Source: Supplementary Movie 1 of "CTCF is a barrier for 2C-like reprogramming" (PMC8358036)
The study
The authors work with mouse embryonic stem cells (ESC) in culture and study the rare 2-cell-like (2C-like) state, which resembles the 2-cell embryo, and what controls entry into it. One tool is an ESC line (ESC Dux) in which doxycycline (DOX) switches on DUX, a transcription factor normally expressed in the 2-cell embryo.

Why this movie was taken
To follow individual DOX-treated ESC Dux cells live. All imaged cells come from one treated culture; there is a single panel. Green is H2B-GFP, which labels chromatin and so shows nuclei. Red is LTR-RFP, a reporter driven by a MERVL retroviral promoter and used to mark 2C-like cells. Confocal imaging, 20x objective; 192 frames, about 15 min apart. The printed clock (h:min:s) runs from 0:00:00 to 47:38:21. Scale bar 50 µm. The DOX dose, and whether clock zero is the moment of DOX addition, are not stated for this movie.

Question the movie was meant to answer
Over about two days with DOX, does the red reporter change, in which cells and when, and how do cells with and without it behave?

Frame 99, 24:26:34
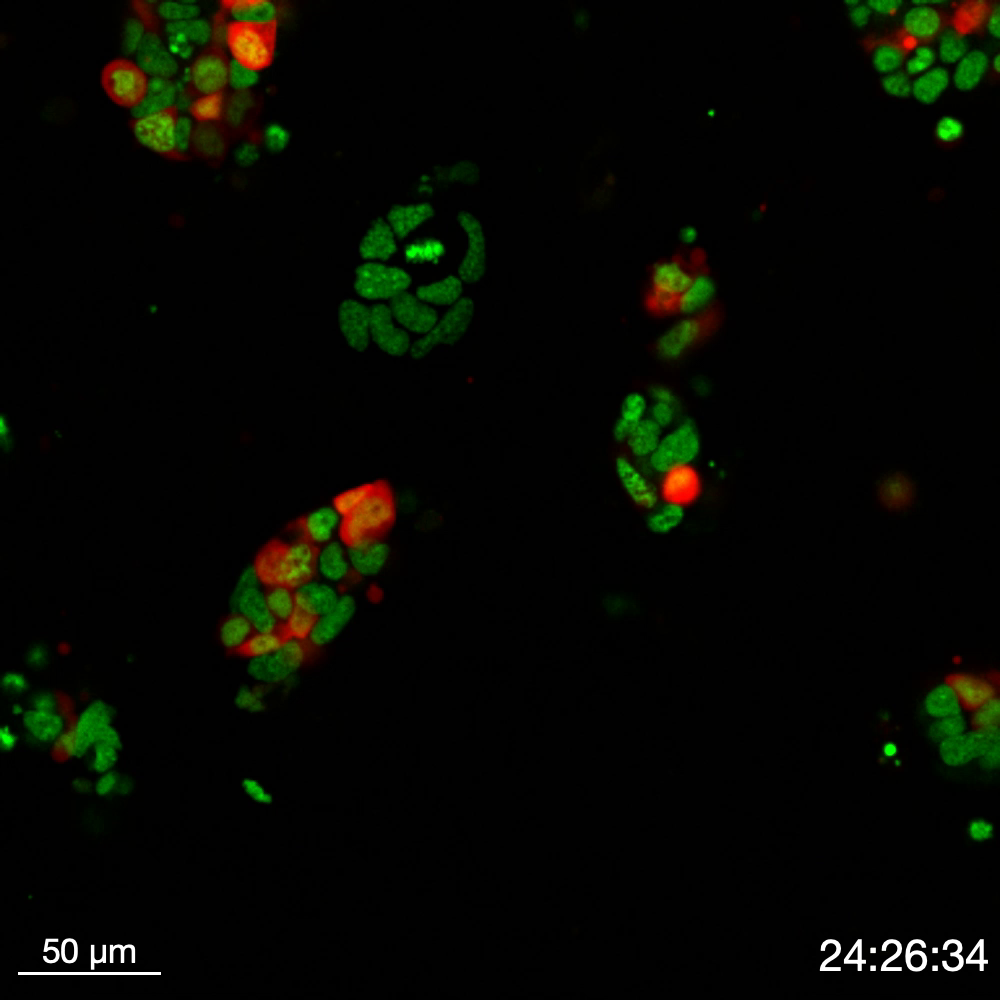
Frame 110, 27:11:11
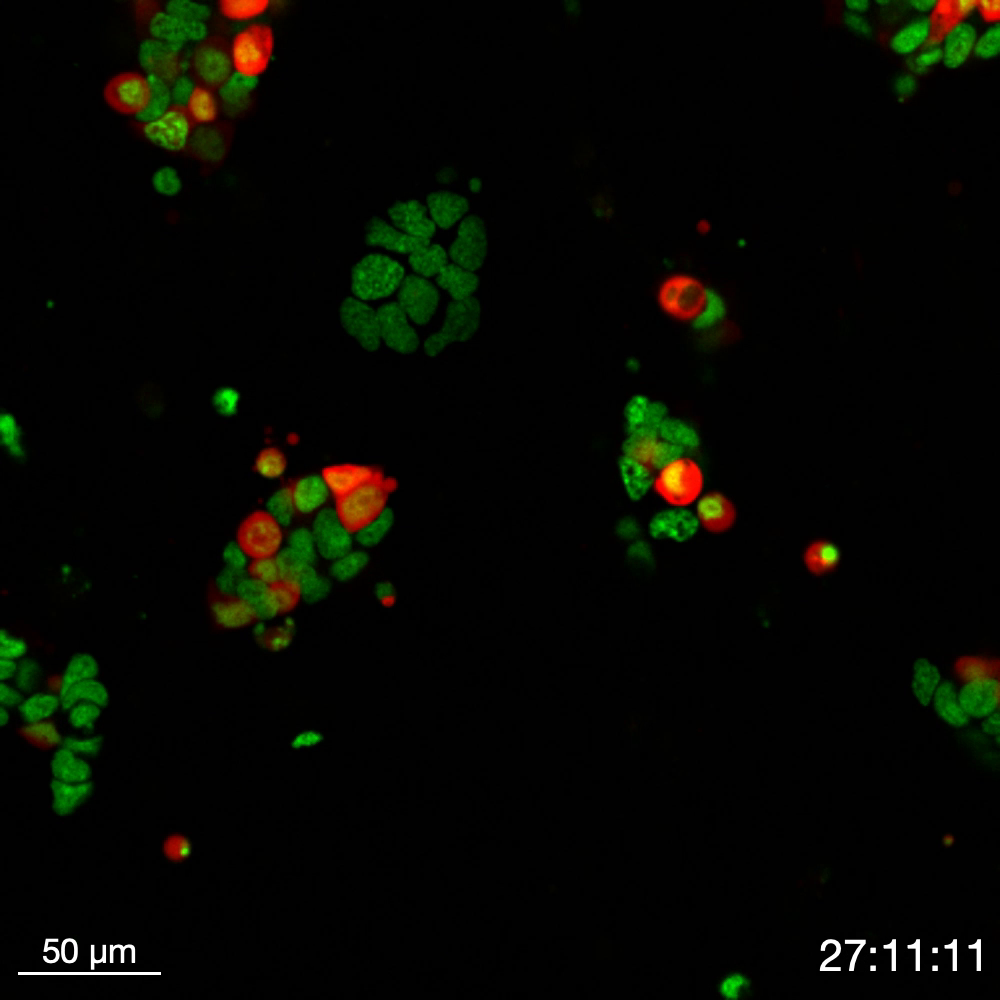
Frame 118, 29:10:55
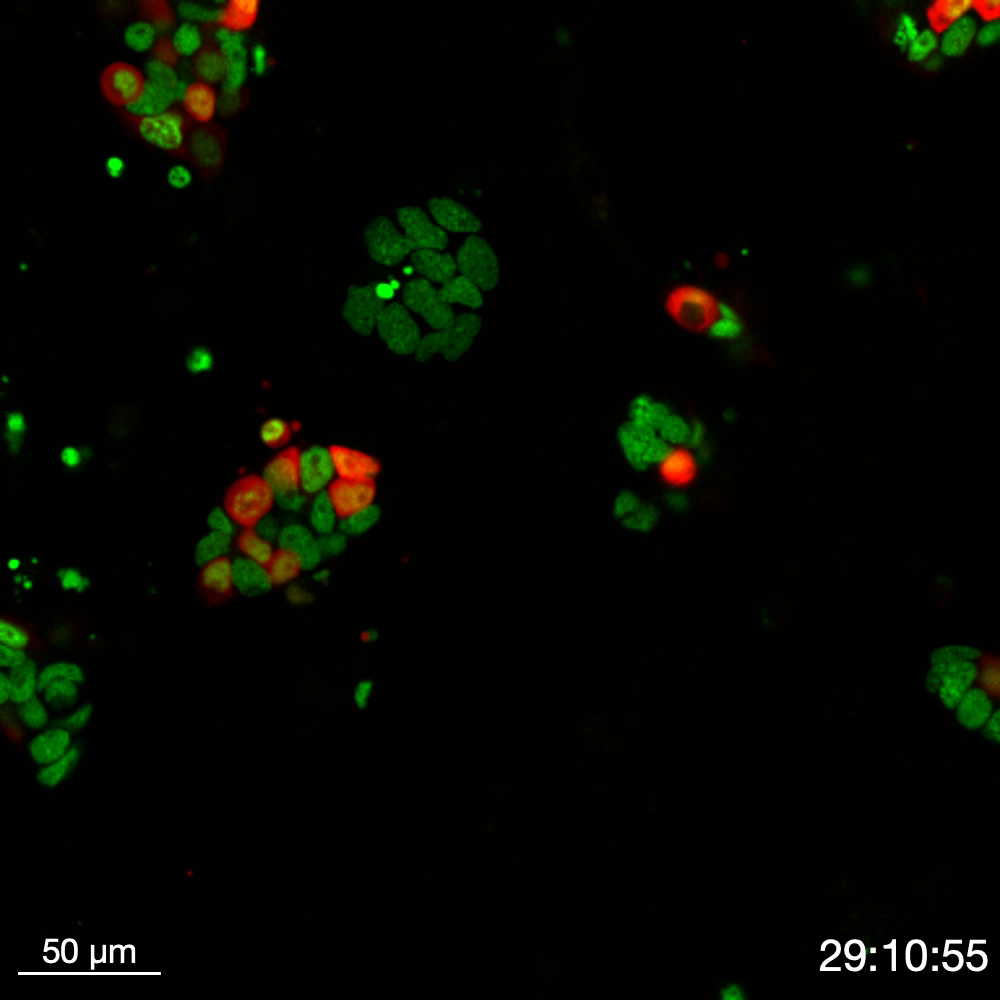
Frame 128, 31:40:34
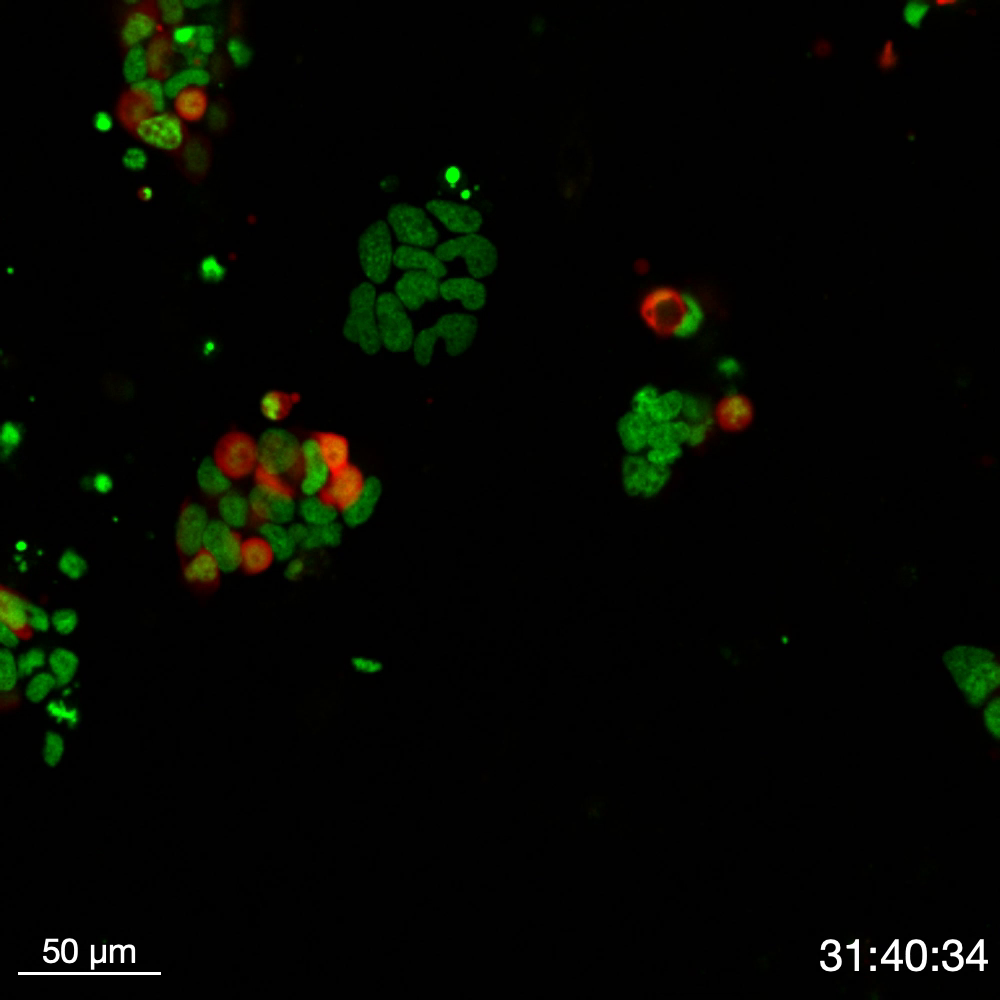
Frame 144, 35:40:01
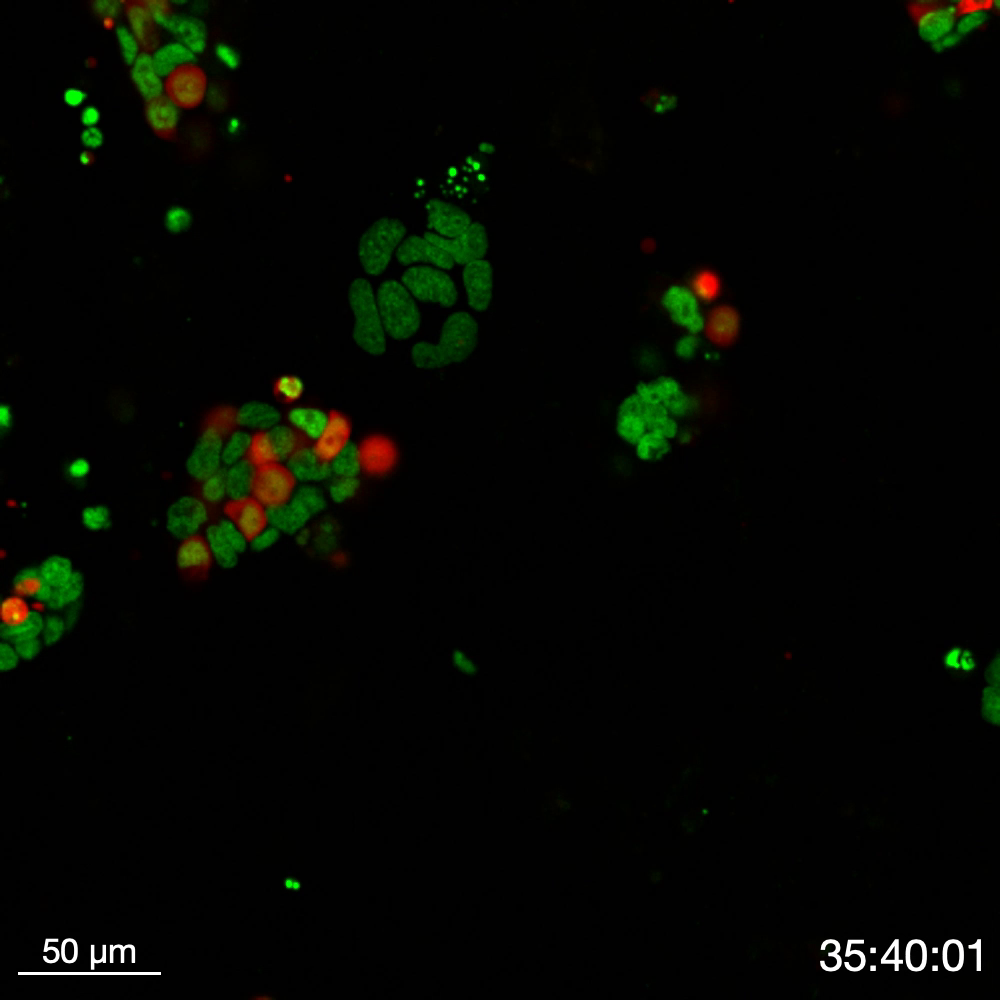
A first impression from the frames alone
Possible cell-in-cell structure: a hollow LTR-RFP shell cupped by a neighbour's crescent nucleus for about eight hours. Seen: from about 25:41 to about 33:55 the MERVL-active cell is a smooth shell of RFP around a dim cavity. Its weak H2B-GFP lies to one side, and the adjoining negative nucleus stays bent into a crescent against it. By 35:10 a smaller dense RFP sphere sits there instead. Known: in entosis the host nucleus is typically pushed into a crescent around a vacuole holding the inner cell, which can survive for hours before it dies. Inference: a rounded, low-adhesion positive cell may be taken up by a negative neighbour, which would be a removal route different from the fragmentation seen elsewhere. A swelling vacuole in the positive cell beside a squeezed neighbour, or stacked cells in one plane, explains it equally well. The geometry is unusually stable for ordinary apoptosis.

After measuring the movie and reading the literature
One DUX-treated cell hollowed out beside its neighbour
In one stem cell pushed towards the 2-cell-like state, dark holes appeared and grew inside the cell itself over about ten hours while the neighbour's nucleus was bent against it, so it was more likely filling with vacuoles than being swallowed, although no membrane or fluid label tests this.

No membrane, fluid or death marker and no z-stack exists for this movie, so cause and mechanism stay untested. What can be settled is the geometry in one cell, and it points away from the first reader's idea.

In the detached arm, one rounded reporter-positive cell is solid red until about frame 97. Small dark holes show at 98-100 and two are clear at 103. The dark area then grows, irregularly, from 142 px at frame 101 to 729 px at 131, about 5 to 11 µm across. A new hole appears at 122-128, and a red septum divides two large ones at 136-141. From about 116 a cap of the cell's dim H2B-GFP lies beside the cavity. Vacuoles arising in the cell explain this best, at about 72%.

Several measurements do not fit neatly. Cavity GFP is above rim GFP at frames 103-122 (20-26 against 10-18), and until 113 the GFP disc overlies the cavity. A nucleus above or below would do this, but so would a swollen nucleus or an engulfed dim cell; I give those 8% each. The segmentation fails in many thin-rim frames and cannot date the onset.

The neighbour's nucleus is bent but not steadily: solidity 0.93 before, 0.68-0.80 at its most bent, 0.85-0.91 at 112-120, 0.91-0.95 just after the shell has gone. Passive pressure fits. It is also bent (0.77) at frame 100, when the holes are tiny, and 0.83 at 146, so bending does not follow the cavity alone. Entry into the neighbour keeps about 5%, since its cytoplasm is unlabelled.

The ending needed correction. A bright sphere is beside the hollow cell at frame 140, so the sphere at 142 is most likely another cell. The hollow cell disappears between 141 and 142 without a whole-frame jump; rupture, floating off and loss of focus cannot be told apart.

A second positive cell at 155-165 has a cavity beside its own nucleus and no crescent neighbour. That makes two cells in one of three movies, with no rate. Movies 2 and 3 show none, but both are weak tests.

The paper reports death of converting cells; its text, peer review file, Figs 1 and 3 and Supplementary Fig. 2 describe no vacuole or engulfment. The nearest opened work is the giant unilocular vacuole of detached epithelial cells, then methuosis; Dux toxicity is described as Noxa-linked apoptosis. What is left as new is the cell type. Ordinary swelling of a dying cell remains a full alternative.

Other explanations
1. RFP+ cell inside the RFP- neighbour (entosis, first reader): about 5%. For: bent nucleus against a round body for hours. Against: the hollow is within the RFP+ cell; the nucleus cups one side only and is less bent at 112-120; contact predates the hollow. Not excluded: neighbour's cytoplasm unlabelled.
2. RFP+ cell as host of a dim or RFP- cell: about 8%. For: own nucleus capped from 116, cavity GFP above rim at 103-122. Against: begins as small separate holes, no bright nucleus within.
3. Cavity is a swollen, pale nucleus of the RFP+ cell with chromatin gathered in the cap: about 8%. For: early GFP disc overlies the cavity, cavity GFP above rim. Against: two holes at 103 and a septum at 136-141; from 122 the GFP is mostly in the cap (98th percentile 98-111 at 122-125, cavity 7-20). A nucleus above or below the cavity would give the same blur.
4. Stacked cells or optical sectioning: about 6%. Against: continuous rim over about 40 frames, new holes and septa.
5. Splice or display artefact: about 1%.
Within the favoured reading, secondary swelling of an already dying cell and a named programme such as methuosis cannot be told apart.

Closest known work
Nearest opened: PMC11542918, giant unilocular vacuole in matrix-detached mammary epithelial cells after actin disruption. Same: small vacuoles lead to one giant vacuole in rounded cells, and it is set apart from entotic vacuoles. Differs: epithelial, drug-treated in suspension, pro-survival, not formed by the other tissue types tested there. Left as new: only the cell type and setting (DUX-induced RFP+ ESC), 1 full case and 1 partial.
PMC4329815 (opened): methuosis review; coalescing vacuoles, intact nucleus, loss of membrane integrity. Differs: cancer cells, Ras or drugs. PMC3118192 (abstract only): same kind.
PMC12716392 (opened in passages): Dux kills ESC with Noxa, Annexin V+; no vacuole in the passages returned.
PMC5101832 (opened in passages): ESC enter mesenchymal cells by entosis and sit in a large host vacuole; here the hollow is in the RFP+ cell.
PMC11059358 (opened in passages): entosis review, mechanism only; no passage for 'crescent' came back.
PMC5362247 (abstract only): DUX4-induced apoptosis. PMC11533606 (abstract only): paraptosis.
Eight searches of titles and abstracts gave no paper on vacuolated 2C-like cells; that is not proof of absence.

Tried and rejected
First hole-detector run gave no output; the second was dominated by the printed clock and scale bar; re-run with text cropped off. It finds the visible case in 26 frames but misses thin rims and most frames of the second cell, so low counts elsewhere do not establish rarity. Splice or global jump at 141-142 rejected. 'Shell became the dense sphere' judged unlikely from frames 137-142. 'Empty cavity' could not be shown: cavity GFP is above rim GFP at 103-122. Movie 3 not scored.

